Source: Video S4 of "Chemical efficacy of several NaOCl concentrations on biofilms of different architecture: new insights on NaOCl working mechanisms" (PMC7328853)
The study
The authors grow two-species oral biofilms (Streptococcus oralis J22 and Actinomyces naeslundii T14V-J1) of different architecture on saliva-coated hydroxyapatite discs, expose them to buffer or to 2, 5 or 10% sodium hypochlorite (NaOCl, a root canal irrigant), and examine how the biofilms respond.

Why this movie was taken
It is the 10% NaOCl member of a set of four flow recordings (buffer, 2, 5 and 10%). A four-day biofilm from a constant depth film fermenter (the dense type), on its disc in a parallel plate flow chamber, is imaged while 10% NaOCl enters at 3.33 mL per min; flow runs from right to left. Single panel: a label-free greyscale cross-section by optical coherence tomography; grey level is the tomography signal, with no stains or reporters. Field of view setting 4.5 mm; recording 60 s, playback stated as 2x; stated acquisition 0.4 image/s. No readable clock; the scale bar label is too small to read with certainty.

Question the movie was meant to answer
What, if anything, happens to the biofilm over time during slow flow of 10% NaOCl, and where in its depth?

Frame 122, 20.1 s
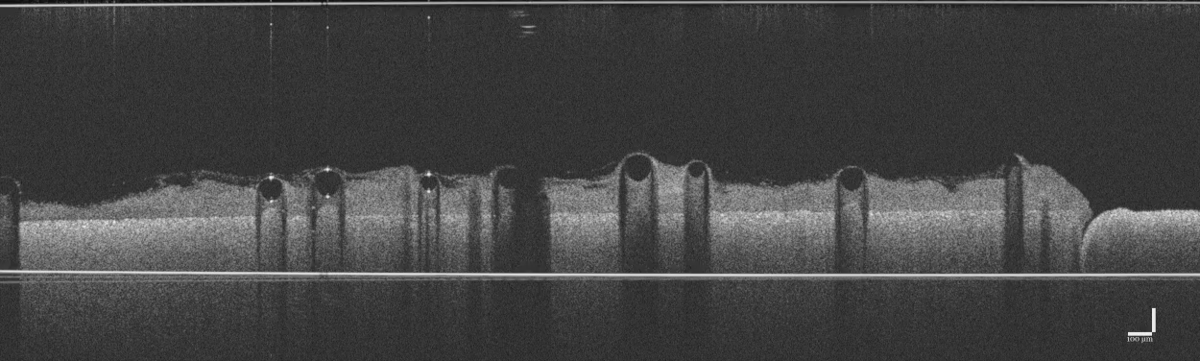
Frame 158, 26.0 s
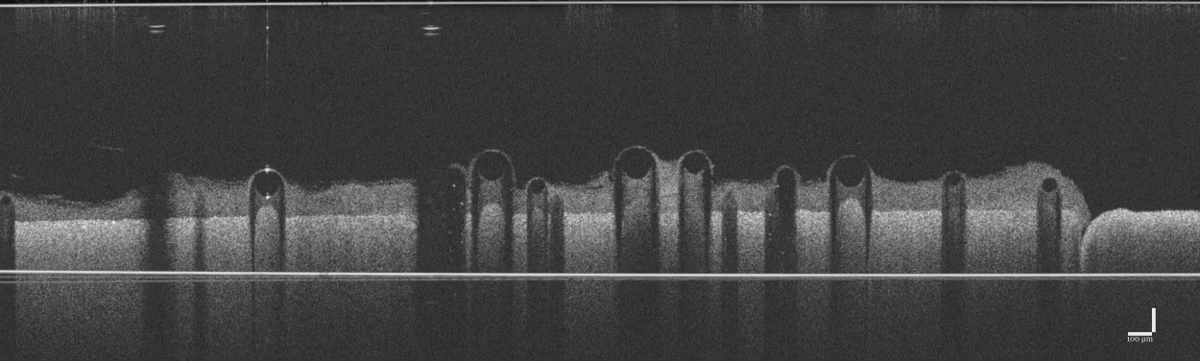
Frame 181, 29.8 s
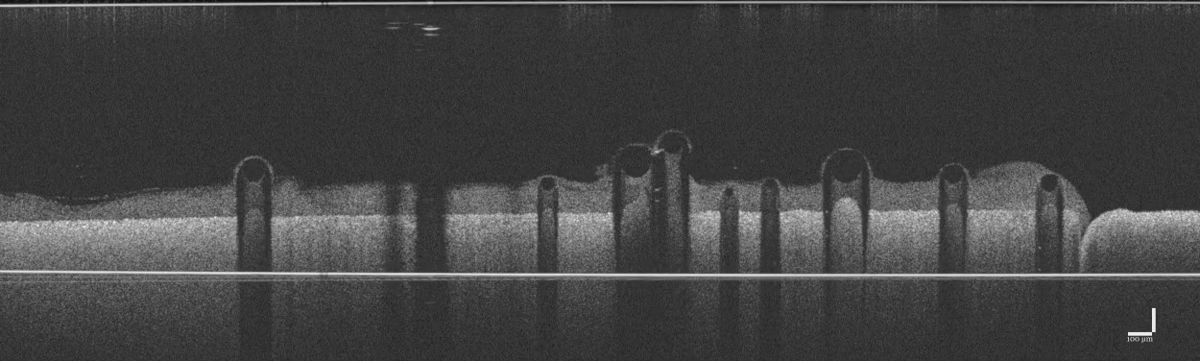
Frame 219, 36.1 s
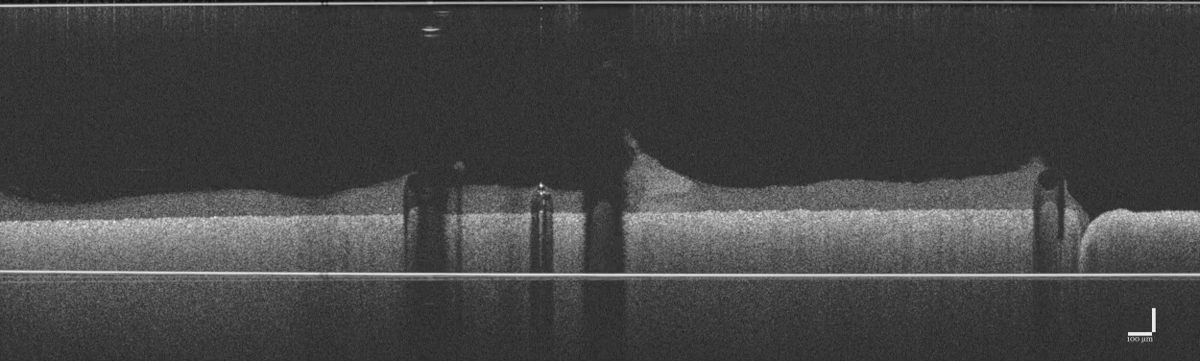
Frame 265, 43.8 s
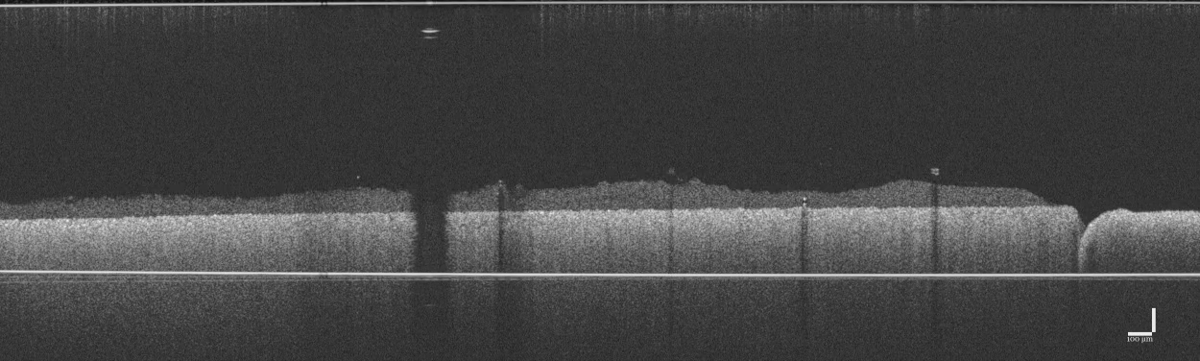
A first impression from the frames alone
A sharply bounded, strongly scattering core survives in the mound while the surrounding biofilm has dimmed. Frames: from about 26 s the tissue beside the mound bubbles stays brighter than its neighbours. By 36-39 s it is a lens with a distinct edge, and at 39.3 s dimmer material lies along its flanks. Established: a reagent consumed as it diffuses can advance as a narrow front around an unreacted core. Inference: the scattering edge may mark the local hypochlorite reaction front, which would answer the 'where in depth' question more directly than height does. The core sits high in the mound, not against the disc, so simple attack from the top does not explain it. A locally different species mix or density is an alternative.

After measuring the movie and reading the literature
A dense biofilm clump stays bright in bleach
In one mound of one recording, dental biofilm that already scattered light most strongly stays brighter than its surroundings as 10% bleach flows past; its lower edge stays put for most of that time, which fits a denser clump reshaped by a bubble better than a chemical front closing in, though density was not tested.

First, what cannot be tested: the movie has no probe for hypochlorite, density or species, and only one plane. Any cause is inferred, from one mound in one of four movies.

The first reader's picture is right. Late in the 10% recording the central mound holds a bright lens with an abrupt edge, in 23 of 23 segmented frames 220-242 (123-127 grey against 97-101). Fluid grey is constant, so display scaling is not responsible.

An advancing reaction front is not supported. The mound was already unusual: it holds the largest locally bright patch in 79 of 80 sampled frames from 3 to 242, and the three brightest of 51 surface-aligned windows before visible change, though the margin over the left end is small. The flanks dim from 136 to about 100 while the core dims from 144 to 130. The lower edge lies on row 193 in 66 of 66 frames across two windows (122-157 and 184-213), and flank columns show no fixed edge. The crest, the most exposed face, has no thickening dim shell.

Some measurements go the other way. In the last 20 images the core shrinks and its lower edge rises by one or two rows, partly with the disc. The loss resembles that of the whole tissue, and the left limit spreads downstream, so creep and erosion suffice, but a stalled front is not excluded. The lower edge cannot be seen before exposure, so only the bright mound, not the bounded lens, is shown to pre-exist. The left half of the lens fills the place of the large bubble and forms when lifted tissue slumps at 219-223.

Timing needs care. The movie behaves as three runs of 121 images, with jumps at 122 and 243. The lens is present at 242 and gone at 243; how it was lost was not recorded.

No sharp lens appears in the other three movies. The 5% movie has almost no bright patch after frame 149. The 2% movie develops a weak, diffuse, low patch at its left end. Buffer was judged by eye.

All six figures were opened; none shows this, nor do the passages read. The nearest opened paper, PMC9325035, follows bright and dim grey classes under flow as whole-field totals. PMC6611762 ties rescaled signal to density.

Best reading, about 70%: a clump, probably denser, that keeps its signal longer and is reshaped by a bubble. Three-dimensional tomography with a hypochlorite probe, without gaps, would decide.

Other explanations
1. Reaction front around an unreacted core (about 15% as main cause, including a front stalled at a structural step). For: sharp edge, steady core grey, dimmer surround, slow late retreat (lower edge up 0.16 px per image, right tip inward 0.46). Against: lower edge static in 66 of 66 frames before that; the crest, most exposed to reagent, has no thickening dim shell; core loss is similar to loss of the whole tissue (-8.8 +- 1.7), and the top surface sinks 0.28 px per image; the left limit moves outward, as in downstream creep. A static lower edge argues against an advancing front, not against a stalled one.
2. Compaction between two bubbles (about 8%). For: the bright zone lies between them at 122-170. Against: its grey falls rather than rises (148, 133) and the mound was bright before bubbles.
3. Out-of-plane clump folded in (about 5%). For: fast rearrangement at 218-221. Against: the right half and lower edge were there before. One plane cannot exclude it.
4. Display or bubble-lens artefact (about 2%). Against: constant fluid grey; lens persists after the bubble; flank columns lack the edge.

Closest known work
Nearest: PMC9325035 (opened, passages): same group's approach, real-time OCT under flow with 2 and 5% NaOCl, bright 'coherent' and dim 'disrupted' grey classes. Differs: whole-field totals, dentine discs, no 10%. Left as new: one enclosed bright domain with a static lower edge.
PMC7328852 (opened, passages): same biofilm, 2% NaOCl static, the same two grey classes as layers; no enclosed core or edge over time.
PMC6611762 (opened, passages): OCT signal follows bacterial density after rescaling, with the same strains; no significant relation without rescaling, so the density reading here is indirect.
PMC10099496 (opened, passages): spatial clusters of surviving Salmonella after oxidants including hypochlorite; different scale, organism and readout.
PMC5515263 and PMC3433435: seen in searches only, not opened.

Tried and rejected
Fixed-threshold segmentation picked fragments; replaced by two-class segmentation above row 199. First scan of the 2% movie used a glass line as the disc; redone, which found the weak diffuse patch now reported. Patch measure in buffer uninformative. Right-tip tracking before 216 unreliable, as small bubbles cross it. Square-root-of-time test not meaningful: edge static, about 20 clear images after the bubble, unknown gaps. Lower edge is also not tracked reliably at about 170-181, when bubbles obscure it. Jumps near 139 and 260 (5%) and 143 and 265 (2%) could be joins; not followed up.

